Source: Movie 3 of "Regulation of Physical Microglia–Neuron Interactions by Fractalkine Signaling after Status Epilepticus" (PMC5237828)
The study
The authors film microglia, the brain's resident immune cells, in mouse cortex after drug-induced seizures, or in brain slices given glutamate to mimic seizure activity. They ask how microglial processes behave around neurons and which signals influence this.

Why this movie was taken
It is a two-colour example used to view microglia and neurons together after glutamate. It shows an acute brain slice from a CX3CR1-GFP/+;Thy1-YFP/+ mouse, previously exposed to glutamate for 10 min (1 mM in the study's standard treatment; not stated for this movie). Green: GFP in microglia. Red: YFP in a subset of pyramidal neurons, including their dendrites. Single panel. In the methods, stacks of 15 planes, 3 µm apart, were taken every minute at room temperature; how planes were combined for display is not stated. The clock runs from 00:00 to 00:47, read as h:min (caption: 48 min). Scale bar 10 µm. A white arrow was added by the authors.

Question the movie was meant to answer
After glutamate exposure, what do microglial processes do over time, and where are they relative to the labelled neuronal structures?

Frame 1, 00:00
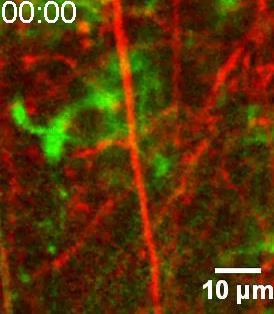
Microglia survey the cortex by continually extending and retracting thin processes, while their cell bodies stay largely in place. Here GFP, expressed from the CX3CR1 locus, fills a microglial cell, and YFP fills a subset of pyramidal neurons. CX3CR1 is the receptor for fractalkine, a ligand made largely by neurons. In other work, microglial processes also steer up gradients of ATP and ADP through P2Y12 receptors, and glutamate acting on neuronal NMDA receptors can trigger such purine signals. The experiment asks whether a glutamate exposure that mimics seizure activity redirects these processes, and whether they go to neurons.

At the start, the microglia already has thick, branched arms beside a long, straight dendrite, probably the apical trunk of a pyramidal neuron. Its arms partly encircle a dark, unlabelled space about 6–7 µm wide, perhaps an unlabelled cell or a small vessel. Fainter GFP-filled processes lie on both sides of the trunk and near its side branch. Overlap there cannot establish contact, because planes at different depths may be combined. The trunk is smooth, without the beading typical of severe excitotoxic injury, so this neuron shows no obvious structural damage. One frame cannot reveal whether the processes are moving or were already here before glutamate.

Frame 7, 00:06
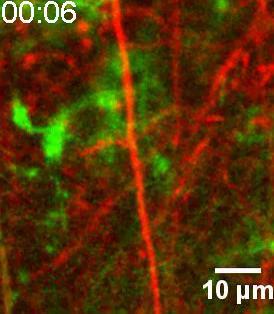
The microglia are reworking their fine processes while the thicker arms keep their layout, which fits local probing more than a wholesale move toward the dendrite. A small GFP-filled bulb, 2–3 µm across, emerges about 5 µm from the base of the brightest part of the cell. It is faint at 00:02, distinct by 00:04 and still there at 00:06. Other small tips gather just below the trunk's side branch from about 00:03, briefly form a loop at 00:05, then mostly fade. They may have retracted or left the imaged depth.

Such turnover within minutes probably reflects actin-driven extension and withdrawal. In other work, bulbous tips accompany purine-guided growth, but surveying processes can swell too, so the cue remains open. The visit near the side branch is not yet lasting contact, and the trunk stays smooth, so visible dendritic damage is not needed for this motility.

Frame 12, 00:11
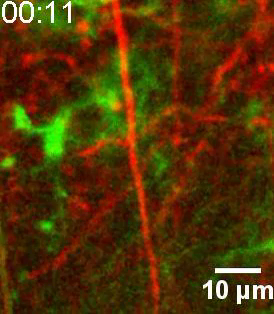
The microglia extends a bulb-tipped process away from the dendrite, with no net advance onto the dendrite itself. The bulb near the base of its brightest part loses signal at 00:07 as another brightens farther out on the same path. By 00:08–00:09 this outer bulb is about 10 µm from the base instead of 5 µm, and it holds there to 00:11 with a thin shaft leading toward it. This is probably one actin-driven extension whose cytoplasm flowed into the tip, though both bulbs show at 00:06, so a separate tip is possible. Growth away from the trunk suggests exploration rather than attraction to this dendrite.

Meanwhile, GFP gathers into a second bulb about 15 µm from that base, compact by 00:08 and then brighter but almost stationary. Cytoplasm is probably accumulating in a paused tip, though a process rising into the imaged planes would look similar.

The swollen end of the cell's outer arm shortens by roughly 1.5 µm, showing that thicker arms also adjust, more slowly. Across the trunk, a thin, straight GFP-filled process has been present since 00:00 and merely varies in sharpness. The trunk remains smooth, and no new lasting contact is evident.

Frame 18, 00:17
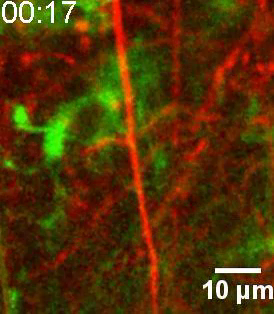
The microglia keeps its new outward process in place while another probe subsides. The process pointing away from the dendrite ends in a bright bulb, about 10 µm from the base of the cell's brightest part. At 00:12 and again at 00:15 GFP fills a continuous curved shaft from base to bulb. The tip has stopped advancing but stays extended through 00:17, so this is a paused, surviving extension rather than a probe withdrawn within a minute or two.

The second bulb stays compact and in place until 00:14, then becomes faint and spread into a short side process without having advanced, which gives little support for guided growth there. The outer arm's end lengthens at 00:16 and rounds up again at 00:17, so even thicker arms remodel reversibly.

The arm arching over the dark space still links the brightest part to the GFP-filled patch beside the trunk. Its signal rises and falls from minute to minute, faint at 00:15 and strong at 00:17, without a lasting gain, so small depth shifts are as likely as cytoplasm flow. The patch barely moves and contact remains unproven. The trunk stays smooth, so the dendrite gives no visible sign of injury.

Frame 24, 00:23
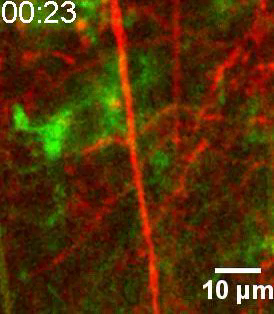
The microglia holds its position beside the dendrite and goes on reshaping its ends, without advancing. The outward process that had kept a bulb about 10 µm from the base of the brightest part is still bright-tipped at 00:20. The bulb then fades through 00:21–00:22 and is lost by 00:23, while a thin shaft remains. The tip therefore stayed out for roughly 13 minutes before emptying, probably as cytoplasm drained back, or it left the imaged depth.

The bridge over the dark space brightens and dims modestly, stronger at 00:21 and weaker at 00:23. Reversals this quick fit small depth shifts or cytoplasm movement better than repeated growth and withdrawal.

The GFP-filled patch beside the trunk keeps its place within a few micrometres of it, as would a standing process neighbourhood, although it has dimmed by about a third since 00:00. Touch remains unproven.

The outer arm's end changes from a rounded bulb to a notched tip at 00:18, then shrinks and re-extends by 00:21, probably through actin remodelling. The second bulb's site brightens compactly at 00:20 and fades again without advancing. The trunk remains smooth, so ongoing motility still comes without visible beading.

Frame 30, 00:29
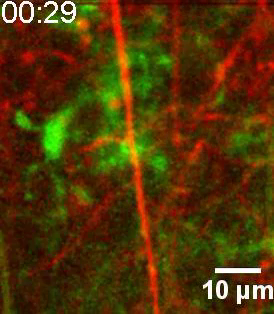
Microglial processes now gather around the point where the side branch leaves the dendritic trunk, the clearest local accumulation so far. At 00:25 GFP strengthens along the patch's lower edge. It overlaps the branch point at 00:26, spreads beneath the side branch by 00:27, and at 00:29 forms a cluster of tips on both sides of the trunk. The cluster's centre moves about 5–6 µm along this path in four minutes, an ordered shift that fits actin-driven extension. The YFP-filled dendrites do not change in step, so a general depth shift is unlikely, but overlap does not prove touch. The 00:03–00:05 visit nearby was briefer, so a local attractant is more plausible now. ATP or fractalkine could act here, but neither is measured.

The microglia is restless elsewhere too. From the base of its bright part, one process bends away from the trunk and carries a bulb to nearly 10 µm at 00:28. Another appears on the dendrite-facing side by 00:27 and lengthens through 00:29, passing well below the cluster. The bright part puts out a short bud at 00:26 that is lost by 00:29, and the outer arm's end shrinks to about half its area. The gathering is thus the strongest part of a wider burst of remodelling, while the trunk remains unbeaded.

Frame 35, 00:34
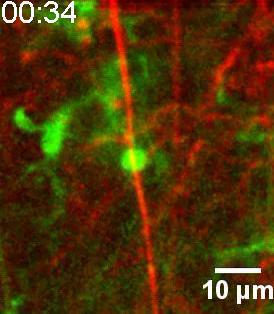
Microglial processes now converge on one spot along the dendrite, turning the loose gathering into a single compact focus. At 00:30 separate GFP-filled tips still lie on both sides of the trunk. By 00:31 the brightest overlaps the trunk, and by 00:32 the flanking tips have dimmed. The focus then swells into a round mass 5–6 µm wide by 00:34, about 4 µm along the trunk from the side branch rather than at the branch point itself.

Tips probably fuse visually as their bulbous ends crowd together and fill with cytoplasm, though some may arrive from other depths. Such inward movement from several directions suggests a focal attractant. In other work, glutamate-triggered process convergence depends on P2Y12, making local ATP or ADP a plausible cue, untested here.

The microglia's bright part stays put and its outer arm end enlarges again, so this is local process movement, not cell migration. The trunk remains continuous and unbeaded through the focus, so convergence needs no visible dendritic damage.

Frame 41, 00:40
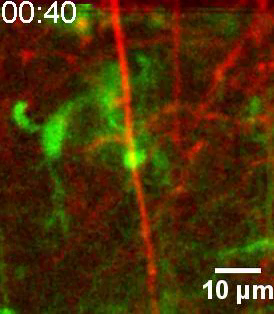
The microglial processes hold their convergence on the dendrite for several minutes, then begin to let go. The GFP-filled focus stays about 6 µm wide and nearly stationary through about 00:38. It then becomes smaller and uneven, roughly 5 µm wide by 00:40. At 00:40 a GFP-filled strand runs from the older patch beside the trunk down to the focus, so some converging processes probably come from that patch. The trunk and the microglia's bright part remain clear, so a general depth shift is an unlikely cause of the shrinkage, although the tips could be moving to another depth.

Tips probably withdraw cytoplasm as a local cue fades. If that cue is ATP or ADP, enzymes such as CD39, which microglia carry (PMC7290360), could clear it; receptor desensitization could also end the attraction. In hippocampal slices, process outgrowth triggered by NMDA is likewise transient (PMC7290360).

Elsewhere, the outer arm's end slims, then curls into a hook at 00:40, while a thin process below the bright part becomes clearer and forks, so probing continues. The trunk remains continuous and unbeaded where the focus sat, showing no visible damage or severing.

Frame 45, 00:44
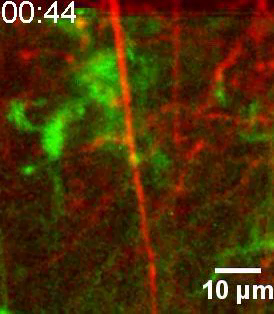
The microglial processes largely finish leaving the first focus on the dendrite while GFP gathers beside the same trunk, nearly 20 µm away along it. The focus shrinks to about 3 µm at 00:42 and leaves a small remnant by 00:44, so the convergence lasted roughly 10 minutes from its compaction. The trunk is continuous there, without beading or visible damage.

Separate GFP-filled tips appear above the older patch at 00:42–00:43, seemingly approaching it, and by 00:44 the patch is a broad, bright, textured mass about 8 by 12 µm. This could be a second convergence on another local cue, perhaps purines. Most brightening occurs within one minute, so processes entering from another depth remain possible. The YFP-filled dendrites do not shift at the same moment, so movement of the whole slice is an unlikely explanation.

Below the microglia's bright part, a side process grows from 00:42 into a distinct bulb by 00:43–00:44, while the forked process fades. The outer arm's hook becomes diffuse. Loss at the first site is therefore not a general halt in motility.

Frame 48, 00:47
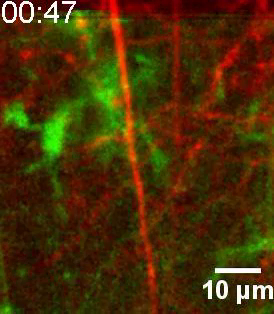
The microglia's second gathering beside the trunk breaks up within about two minutes, without condensing into a single round focus. The broad GFP-filled mass resolves into two compact spots at 00:45. At the same time the bridge over the dark space swells to about twice its usual brightness and puts short fingers into that space, so the arm joining the bright part to the patch takes part in the same burst. The spot farther from the side branch fades by 00:46, leaving roughly the older, longer-lived patch, and the bridge and its fingers subside. Brief crowding of tips fits better than a sustained cue, though a very short convergence is not excluded.

At the first site, the last remnant on the trunk is essentially gone by 00:46–00:47, completing that release. The microglia still probes: the side process below its bright part loses its bulb but persists as a thin, tapered process, and the outer arm's hook draws in to a compact end.

The bright part has stayed put and the trunk ends continuous and unbeaded. Overall, the movie shows ongoing surveillance with one clear, reversible convergence, without visible dendritic damage. Its cue and true contact remain untested here.

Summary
Microglia survey cortex by extending and withdrawing fine, actin-driven processes while their cell bodies stay put. In other work, glutamate acting on neuronal NMDA receptors releases purines that make processes extend and converge through P2Y12 (PMC5770428).

Until about 00:23 the microglial processes probed locally. One bulb-tipped process reached about 10 µm from the base of the microglia's bright part by 00:08–00:09, pointing away from the dendrite, and kept its bulb until about 00:21. Another bulb swelled and faded in place, the outer arm changed shape, and a visit near a dendritic side branch at 00:03–00:05 did not last. From 00:25 GFP-filled processes gathered around that branch point, reaching both sides of the trunk by 00:29, while other processes also became more restless. From 00:31 the gathering condensed into one focus, 5–6 µm wide by 00:34, on the trunk slightly beyond the branch. The focus held until about 00:38, was shrinking by 00:40 and was essentially gone by 00:46–00:47. A brighter mass at an older patch beside the trunk at 00:44 broke up within two minutes.

The microglia's bright part stayed in place and probing continued elsewhere. The dendrite remained continuous and unbeaded, so the gathering needed no visible dendritic damage.

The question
After glutamate exposure, microglial processes mostly kept probing, but several gathered on one short stretch of a YFP-filled dendritic trunk and then dispersed. The frames from 00:25 to 00:29 show the gathering, 00:31 to 00:38 the compact focus, and 00:40 to 00:47 the release.

The movie answers the question partly. It clearly shows a transient convergence overlapping a labelled dendrite. It does not prove touch, because planes may be combined and processes may shift in depth. Most neurons are unlabelled, so another structure could be the target. With one clear event and no untreated control or receptor block, it cannot show that glutamate caused the convergence or identify the signal.

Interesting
1. Microglial processes visited the branch region at 00:03–00:05 and converged about 6 µm away more than 20 minutes later. This stretch may be a preferred site, perhaps a synapse cluster or purine source. Confidence is low, with one return to a nearby rather than identical spot. Longer imaging with a synaptic marker and an ATP sensor could test it.

2. Two GFP-filled patches, one on each side of the trunk, are present from 00:00 to 00:47, although they dim and brighten. The gathering started at the lower edge of the patch nearer the bright part, and a strand joined that patch to the focus at 00:40. Resident processes may therefore supply converging tips. Their presence is fairly certain, their role is not. Multicolour microglial labelling with full three-dimensional stacks would trace each tip to its cell.

3. The convergence began about 25 minutes into the recording and coincided with a wider burst of process movement at 00:26–00:31, including two new processes that did not head for the focus. A broad rise in motility may accompany a local attractant, rather than one spot acting alone. Confidence is moderate for the coincidence, low for cause. Dendritic calcium imaging, with NMDA receptor or P2Y12 blockers and untreated slices, could test it.

